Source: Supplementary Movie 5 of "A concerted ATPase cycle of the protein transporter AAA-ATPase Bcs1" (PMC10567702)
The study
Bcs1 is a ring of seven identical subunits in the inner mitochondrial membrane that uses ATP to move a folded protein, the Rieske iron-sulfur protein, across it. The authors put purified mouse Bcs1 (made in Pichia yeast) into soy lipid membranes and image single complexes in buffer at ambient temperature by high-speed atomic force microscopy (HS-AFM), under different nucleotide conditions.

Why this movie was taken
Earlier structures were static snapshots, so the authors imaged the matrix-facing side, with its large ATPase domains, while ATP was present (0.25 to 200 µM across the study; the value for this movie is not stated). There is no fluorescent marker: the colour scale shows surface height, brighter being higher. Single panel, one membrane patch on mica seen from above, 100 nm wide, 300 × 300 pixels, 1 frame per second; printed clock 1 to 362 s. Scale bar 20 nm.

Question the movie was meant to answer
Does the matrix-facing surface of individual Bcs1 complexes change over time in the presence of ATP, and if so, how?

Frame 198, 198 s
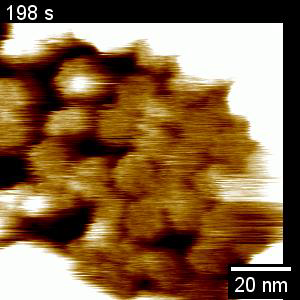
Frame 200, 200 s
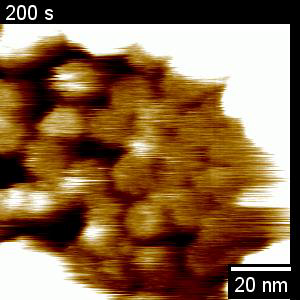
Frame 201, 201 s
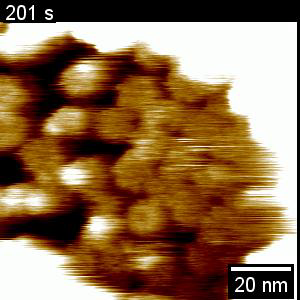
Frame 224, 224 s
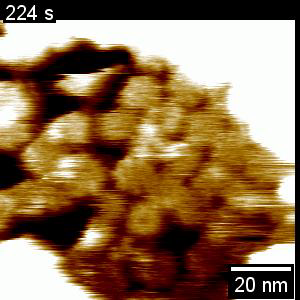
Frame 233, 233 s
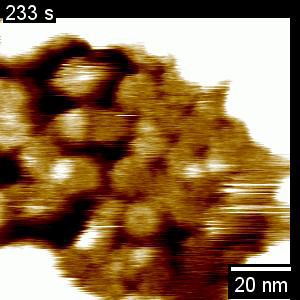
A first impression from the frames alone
One ring switches reversibly as a whole between a broad flat disk and a narrower, taller, hollow ring, with no stable half-open form. The ring is flat at 198 s and hollow, even and about 11 nm wide at 200, 201, 224, 233 and 258 s, while its neighbours stay low. Height, width and hollowness change together within about one frame, so all seven ATPase subunits probably move in concert rather than one after another round the ring. Many AAA motors that thread unfolded chains are thought to step sequentially. A concerted change would suit an airlock for a folded protein. Subunits are not resolved, and sequential steps faster than the scan would look the same. That ATP drives the switch is inferred.

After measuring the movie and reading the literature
Bcs1 ring jumps between flat and tall
In ATP, one seven-part protein ring in a membrane jumped between a flat form and a taller hollow form 19 times in six minutes with no lasting halfway form, which is what the source paper itself reports and times far more finely.

Bcs1 is a seven-part ATPase ring that moves a folded protein across the inner mitochondrial membrane. The first reader proposed that one ring jumps as a whole between a flat disk and a taller, narrower, even, hollow ring, so that its subunits probably act in concert.

Some of the description did not hold. Of 45 tall frames, 29 are more uneven than nearly all flat ones. Narrowing could not be measured frame by frame, because the flat form merges with its neighbours. The neighbours are not quiet; they switch as well, out of step with this ring.

The core did hold for this ring. It was tall in 45 of 362 frames, in 19 visits, with two height groups and no third. A central dip appears in 81% of tall and 15% of flat frames. All four quarters were up in 39 of 45 tall frames, and no flat frame had two quarters up.

A few frames were caught during a switch. Left and right halves stepped within one scan line at four of five edges. The exception is frame 77, where the rise differs by three lines and the upper half sits near half height for about 12 lines. That could be a brief part-open ring or one badly levelled frame. No partial form persisted.

Clear two-state rings also occur in both other ATP movies opened: 5 of 16 sites in one and 1 of 7 in the other. Four ATPγS rings crossed the threshold in 2 of 796 ring-frames. The apo movie crossed in 21 of 608 and is too poorly levelled to use. Packed rings in the main movie were less clean, with 88 of 141 tall frames fully up.

The movie cannot test concert among seven unresolved subunits, nor that ATP drives the switch. The source paper can: opposite sides showed zero lag in 178 of 178 line-scan traces, any sequential step must be faster than 30-40 microseconds, and dwell times were measured from 0.25 to 200 micromolar ATP. Concert is the paper's title, its Fig. 2 uses this movie, and its discussion makes the same contrast with hand-over-hand motors. Later cryo-EM agrees, and the airlock idea is in print.

What remains is weak: this ring seems slow in both states and slower late on, but that is one of eight rings and does not survive correction.

Verdict: a real two-state switch, correctly interpreted, and already the paper's own result.

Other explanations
1. Fast sequential steps round the ring: not excluded by the movie; limited by the paper to <30-40 µs per neighbour; PMC11143374 found no mixed intermediates by cryo-EM. About 12%.
2. Short-lived part-open ring: frame 77 is the only candidate (1 of 19 visits); 4 of 5 line edges and the lack of persistence speak against. A single poorly levelled frame would look the same. About 5%.
3. Tip, levelling or drift artefact: against it are recurring equal heights, hollow shape, unsynchronised neighbours and ATPγS rings with 2 of 796 crossings; the noisy apo movie gives no help. About 3%.
4. ATP-independent switching: against it are ATPγS and the ATP-dependent dwell in Fig. 3. A hydrolysis-dead mutant was not seen in the passages read. About 3%.

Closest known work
PMC10567702 (opened): same movie, observation and interpretation, with microsecond timing. Nothing in the reported finding is left as new.
PMC11143374 (opened, passages): cryo-EM of mouse Bcs1L during hydrolysis; subunits alternate uniformly without detectable intermediates. Same conclusion, static method.
PMC12219900 (opened, passages): substrate-bound Bcs1 structures and the airlock-like mechanism, with Kater 2020 cited for the idea.
PMC6917787 (Abo1) and PMC5984625 (ClpB), abstracts only: HS-AFM of AAA+ rings that pass through asymmetric or spiral forms; they differ in mechanism.

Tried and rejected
Free position search per frame: jumped to brighter neighbours. Seven-fold harmonic test: nothing beyond low orders. Per-frame flat width: too noisy. Pooling dwells over all sites: many lie beside debris. Apo movie as numerical control: levelling noise. Quarter test on packed neighbours: 88 of 141 tall frames fully up, but overlapping rings and a fixed position make partial counts hard to read. Missed short visits explain long flat intervals in rings with single-frame visits (simulated 12.7-32.9) but not in this one.

